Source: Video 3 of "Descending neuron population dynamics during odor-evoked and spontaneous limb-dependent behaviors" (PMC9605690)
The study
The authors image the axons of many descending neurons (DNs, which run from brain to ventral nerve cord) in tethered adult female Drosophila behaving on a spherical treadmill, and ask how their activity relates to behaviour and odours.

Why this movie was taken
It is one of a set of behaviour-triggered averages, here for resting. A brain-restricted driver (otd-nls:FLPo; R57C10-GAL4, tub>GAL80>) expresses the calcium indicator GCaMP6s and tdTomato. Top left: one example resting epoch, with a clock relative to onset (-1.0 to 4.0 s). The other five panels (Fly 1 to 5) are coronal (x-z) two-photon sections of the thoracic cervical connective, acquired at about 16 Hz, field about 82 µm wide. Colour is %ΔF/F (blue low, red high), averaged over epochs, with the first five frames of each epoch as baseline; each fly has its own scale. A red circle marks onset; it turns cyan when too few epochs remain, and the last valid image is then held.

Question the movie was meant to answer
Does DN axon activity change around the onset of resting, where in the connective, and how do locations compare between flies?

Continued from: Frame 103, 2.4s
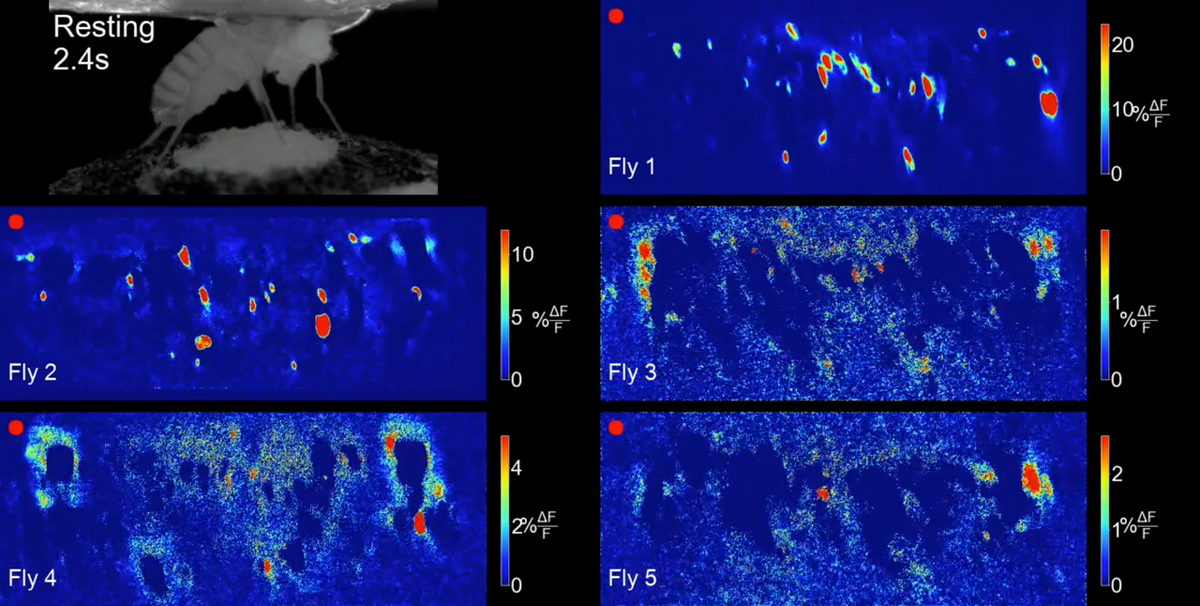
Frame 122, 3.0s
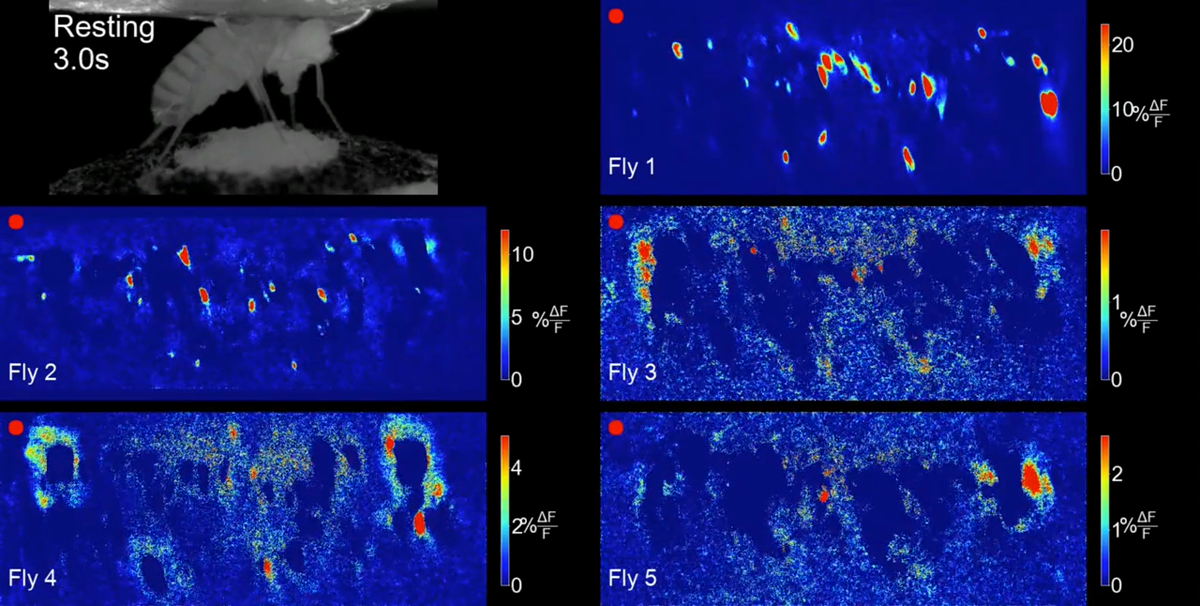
The descending axons split by how consistently they accompany rest. In Fly 2, the ventral axon on one side fades, partly recovers, then all but disappears just before 2.6 s. Its partner, still at the top of its scale at about 2.6 s, collapses within a tenth of a second and reaches baseline by about 2.7 s; a lateral axon vanishes at 2.4 s and the far-lateral spot at 2.8 s. All belong to the head-grooming set. GCaMP6s cannot clear that fast, so a few strongly active, probably grooming-like epochs have dropped out of the average. Sustained ventral firing is therefore not a general feature of rest.

Fly 2's dorsal and near-midline axons, which are weak around both walking and grooming, mostly stay high through the same steps. That argues against tissue movement and suggests activity shared more widely across epochs. In Fly 1, a walking-related dorsolateral axon reaches the top of its scale by about 2.7 s, drops abruptly at 2.8 s and recovers; the established axons hold. Fly 5's dark gaps broaden further, while Flies 3 and 4 barely change.

The example fly's legs and the ball stay still, but from about 2.5 s it slowly extends its proboscis, most fully at about 2.9–3.0 s. Rest here means still legs, and a head movement can accompany it.

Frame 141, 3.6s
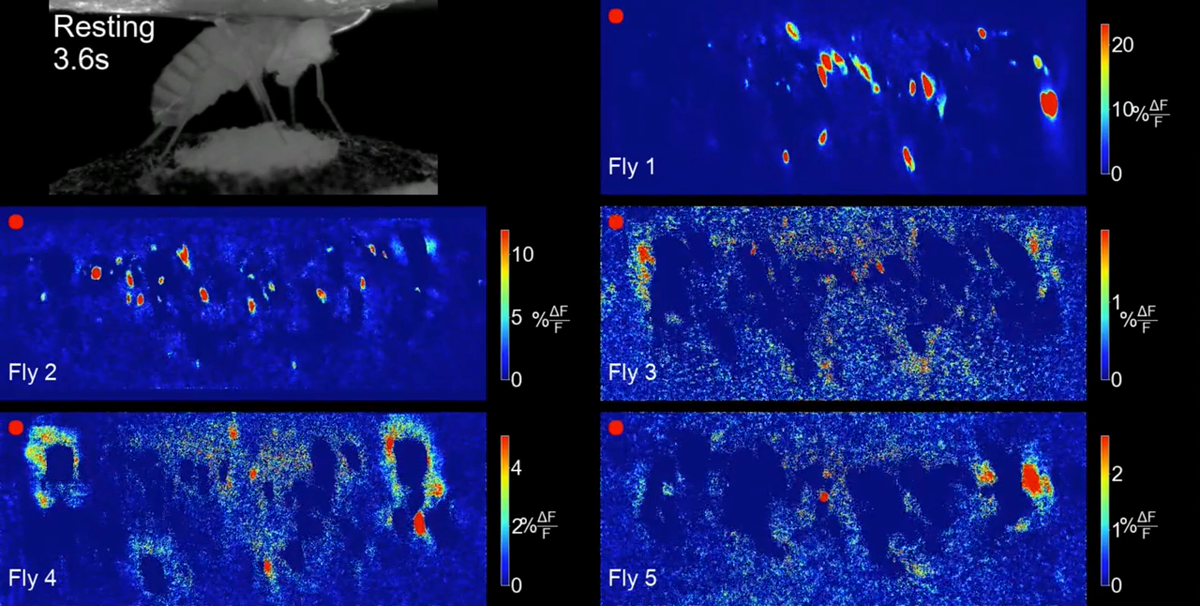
Different descending axons become active late in rest, but the average now rests on fewer, longer bouts. In Fly 2, a dorsolateral axon, silent at 3.0 s, climbs to the top of the scale by about 3.4 s, and an axon nearer the midline brightens over the same period. Both sit where this fly's walking average is bright, and there they rise before walking is scored. Their growth here, partly in steps, could mean preparation for the next action or small movements in a few remaining epochs.

Other steps are too quick for GCaMP6s. Fly 2's far-lateral signal builds to the top of the scale, then disappears at about 3.6 s as a lateral axon on the other side, already faint, jumps. In Fly 1, one dorsolateral site loses about two-thirds of its signal at about 3.2 s and is gone by 3.5 s, when sites on the other side also step down. Epochs leaving the average explain these better than sudden silence. Fly 1's lateral and near-midline axons persist, making them its steadier rest-associated group.

Fly 3's lateral patches shrink, Fly 5's dark gaps widen slightly, and Fly 4 is steady. The example fly keeps its stance and slowly retracts its proboscis, which is back near its resting position by about 3.5 s; no axon map can be tied to it.

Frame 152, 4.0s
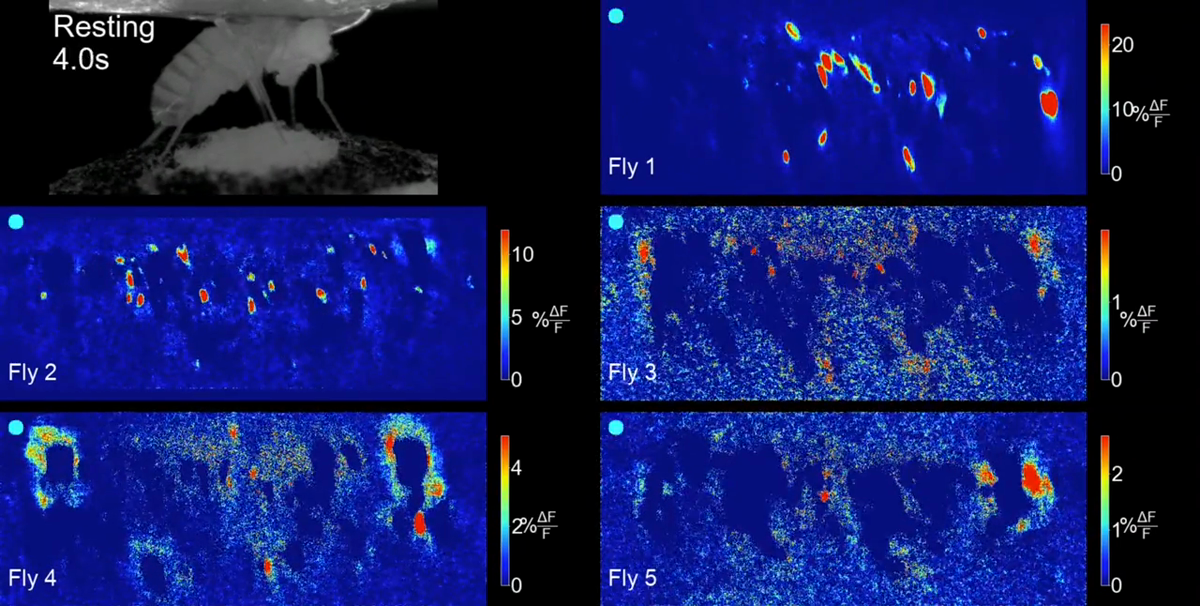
The rest-associated axon pattern is largely stable as the record ends, with the example fly still holding its stance. In Fly 1, the lateral, near-midline and ventral axons show no clear change, so their elevated signal lasts through this interval, at least in the long bouts that remain.

Fly 2's walking-related dorsolateral axon, which had ramped to the top of its scale, drops between 3.7 and 3.8 s and is gone by about 3.95 s, and a neighbour closer to the midline rises and falls with it, while a third dorsolateral axon brightens slightly. A loss this quick fits a changing set of epochs better than one neuron switching off. The axon that jumped at 3.6 s on the other side persists, as do most others.

In Fly 5, faint signal flickers beside the surviving near-midline core, but the core itself weakens slightly, so renewed firing is not clear. Paired dark gaps remain in Flies 3 and 5, consistent with walking axons staying below their pre-rest level. Fly 4 is nearly steady.

In the last image all averages are marked as held, so persistence beyond this point cannot be read as neural activity. Rest therefore seems to involve both rising and falling DN axons, with locations that match only partly between flies.

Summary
Descending axons carry brain signals to thoracic circuits for the limbs and body, and GCaMP6s reports their spiking as slow calcium changes. From -1.0 to -0.8 s the axons were near baseline, as defined, while the example fly walked. Before rest onset the population divided. In Fly 1 a lateral axon rose from about 4% at -0.8 s to over 20% by -0.1 s, and discrete Fly 2 axons passed 10%. In Flies 3 to 5, axons that are bright around walking went dark, as did a ventral pair used in head grooming. Fast ball turning ended at about -0.5 s, legs moved until about 0.2 s and the ball rocked until about 0.35 s.

From 0 to 1.1 s four head-grooming axons joined in Fly 2, including the putative DNx01 pair, while one Fly 5 near-midline cluster faded. By 2.4 s lateral signals had grown in Flies 3 to 5. From about 2.2 s, abrupt steps in Flies 1 and 2 probably reflect epochs leaving the average; by 2.8 s Fly 2's four grooming axons were near baseline. The example fly extended and retracted its proboscis between about 2.5 and 3.5 s with still legs. Fly 1's main axons stayed high to 4.0 s.

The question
The movie answers it partly. DN axon signal does change around rest onset: compare -0.8 s with 0.5 s. Flies 1 and 2 show strong rises in separate lateral, dorsal and near-midline axons, most of them weak around walking and head grooming and so the best candidates for rest-related cells. Flies 3 to 5 show weaker rises alongside dark areas, paired across the midline, that match walking axons (0.5 and 2.4 s). Part of Fly 2's later rise matches head grooming, and late dorsolateral rises in Flies 1 and 2 match walking, so these are probably not rest signals. Locations match only loosely: darkening of walking axons and growing lateral signal recur in Flies 3 to 5, but no rising axon can be matched confidently across all five flies. Different scales, hidden negative values and unknown epoch numbers prevent a firm comparison, and averages cannot show whether DNs cause rest.

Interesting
1. Some axons rise before the marked onset (Flies 1 and 2, -0.8 to -0.1 s), and Fly 1's lateral and near-midline axons are almost silent around walking onset. They may promote stopping, accompany slowing or reflect earlier behaviour. I am confident of the early rise, unsure of its role. Aligning single epochs to the last leg movement, then activating or silencing identified DNs, would test this.

2. Lateral signal grows beside or around dark walking axons in Flies 3 to 5 (2.4 s; rims in Fly 4). Neighbouring DNs may have opposite rest and walking tuning, but tissue shift could also produce bright rims. Confidence is low to moderate. Signed maps and the tdTomato channel would separate these.

3. Fly 2's putative DNx01 pair rises at rest onset (0 to 0.6 s) and drops out abruptly at 2.4–2.7 s, while the matching ventral pair goes dark in Flies 3 to 5. A few epochs with grooming or antennal contact would explain it. Confidence is high for the match to grooming axons, moderate for the cause. Single-epoch traces with scored antennal contact and a constant epoch number would test it.

